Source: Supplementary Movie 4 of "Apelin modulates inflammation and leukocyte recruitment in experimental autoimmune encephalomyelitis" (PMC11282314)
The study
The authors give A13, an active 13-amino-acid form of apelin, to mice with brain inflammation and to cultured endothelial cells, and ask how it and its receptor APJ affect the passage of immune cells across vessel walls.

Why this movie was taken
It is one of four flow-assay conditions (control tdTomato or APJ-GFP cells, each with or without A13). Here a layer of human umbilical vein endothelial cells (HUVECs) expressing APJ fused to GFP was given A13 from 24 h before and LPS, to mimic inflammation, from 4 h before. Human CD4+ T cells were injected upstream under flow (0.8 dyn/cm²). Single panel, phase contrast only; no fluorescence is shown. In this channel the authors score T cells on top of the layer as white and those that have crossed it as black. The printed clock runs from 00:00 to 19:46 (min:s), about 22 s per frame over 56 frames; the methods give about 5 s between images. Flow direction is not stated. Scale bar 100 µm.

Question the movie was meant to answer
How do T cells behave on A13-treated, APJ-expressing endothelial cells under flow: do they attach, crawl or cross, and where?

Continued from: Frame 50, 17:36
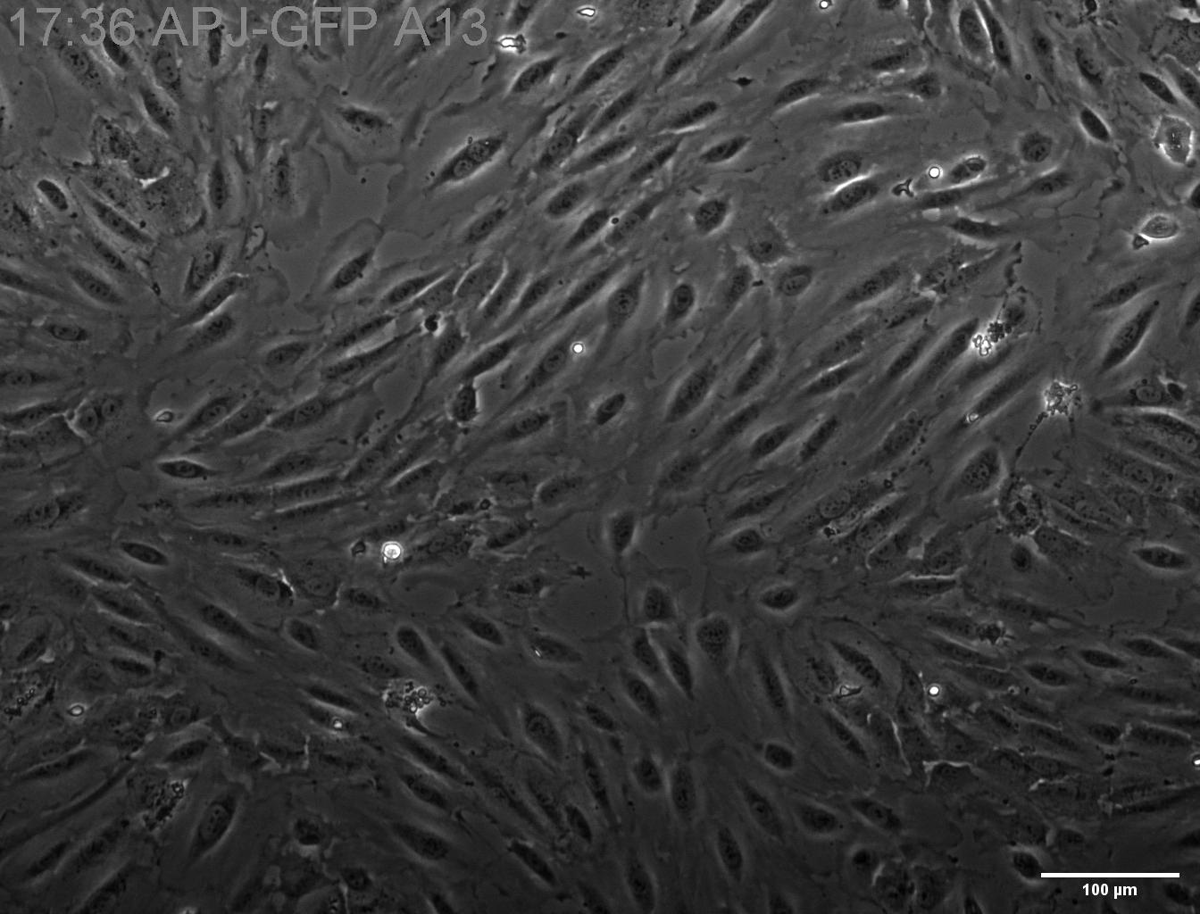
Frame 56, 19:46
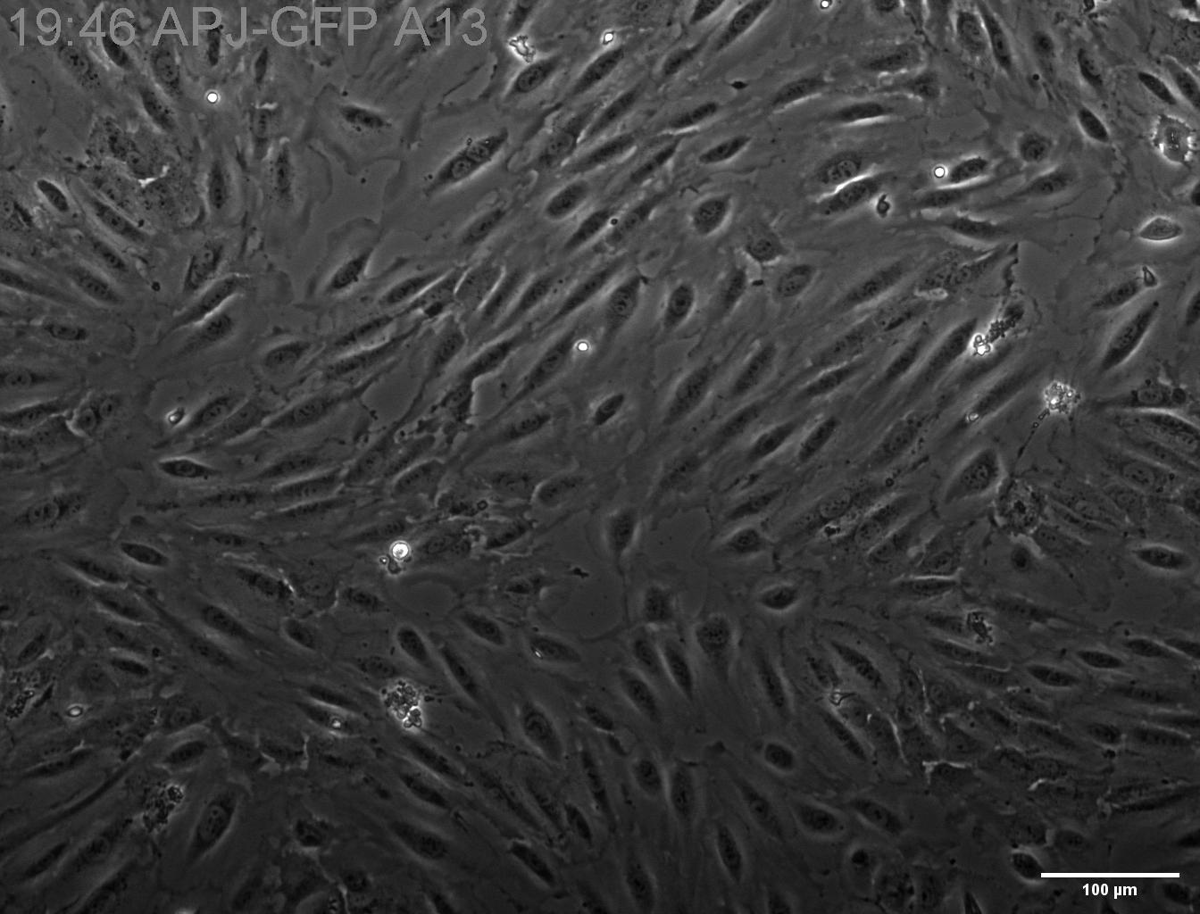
The T cells end the movie in three states: compact and uniformly dark, polarised and crawling, or round and loosely held. Three compact cells have stayed dark to the end and have probably crossed. Two shape-changing crawlers move roughly 20-26 µm, one mainly upstream and one mostly across the flow, at about 9-12 µm/min, best explained by actin-driven crawling on integrin bonds. A third reaches the large round cell, disappears at its edge around 19:03 and comes out on its far side by 19:24-19:46. The large cell shifts little, so the crawler may have passed beneath or around it.

The polarised cell among the ragged HUVECs turns bright and round at 18:20-18:41, then dark again, without another cell visibly landing on it. It probably lifted and re-spread on top, which shows that brief darkness alone is not crossing.

The repeatedly releasing round cell moves downstream, from about 0.4 to 1.9 µm/s, and is gone by 19:24. A newcomer still travels about 5.5 µm/s, so delivery continues. The large, central and edge-held cells slip only about 3-6 µm.

One rounded HUVEC seems to spread again while granular ones keep degrading. This field alone cannot reveal A13's effect.

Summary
Inflamed endothelium recruits T cells stepwise: brief tethers slow them, integrin bonds hold them, and they then polarise, crawl and cross. Here the HUVEC sheet was almost free of T cells at 00:00, and the main stream arrived at 01:47. By 02:09-02:52 many skimmed the surface and round cells began to stick. From 03:14 most weak contacts were lost, while a small set persisted. Between 06:28 and 07:32 one cell travelled 47, 31, then 3 µm in successive intervals and then held for at least seven minutes, consistent with rolling to arrest; another that slowed similarly was gone at 07:54. Several held cells darkened and changed shape, crawling upstream, downstream or across the flow at up to about 12 µm/min. Three became compact and uniformly dark and stayed so, as T cells beneath the layer would. Meanwhile, individual HUVECs contracted, blebbed or re-spread, but most of the sheet held. Selectins, integrins and their ligands are inferred from other work; phase contrast shows only behaviour.

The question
T cells attach to A13-treated, APJ-expressing HUVECs, but capture is selective and often reversible. Attachment shows no obvious preferred site. Several cells crawl, often along HUVEC margins or through ragged areas. Three probably cross: one at a HUVEC tip (02:52-03:57), one beside a HUVEC nucleus (07:11-11:08) and one at a HUVEC margin (10:03-11:30). In the last two a bright part shrinks while a dark part grows beside it. They meet the usual phase-contrast test, lasting uniform darkness (PMC9254146), but depth was not imaged. Other darkened cells had tails or brightened again and were probably on top. In the three companion movies, one field each, roughly 11-28 round bright cells are attached at sampled times after about 05:00, against 3-8 here. That would fit reduced adhesion with A13 and APJ together, but one field per condition, with unknown T-cell delivery, cannot establish it.

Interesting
1. Some T cells stay round yet creep downstream: the large one moves roughly 40 µm between 03:57 and 19:46. Bonds may hold without triggering polarisation, perhaps because chemokine signals are weak. The creep is clear, its cause uncertain. Test by adding CXCL12 or blocking LFA-1 or VLA-4.

2. HUVECs contract individually, without visible T-cell contact. Some granular, ragged cells at 00:00 seem smoother and re-spread by 10:03, while others newly degrade by 19:46, and a pale oval between cells opens at about 03:35 and closes by 06:49. This could be reversible Rho-driven contraction alongside death. I am moderately sure. Test with a RhoA sensor, ROCK inhibition and annexin V, with and without LPS, A13 and APJ-GFP.

3. Darkening has two outcomes. Three cells stay compact and dark, whereas one among ragged HUVECs rounds up brightly at 10:25-11:51 and again at 18:20-18:41 before darkening each time. Scoring white-to-dark from single frames could therefore overcount crossing. I am fairly confident. Test with confocal imaging of labelled T cells and junctions.

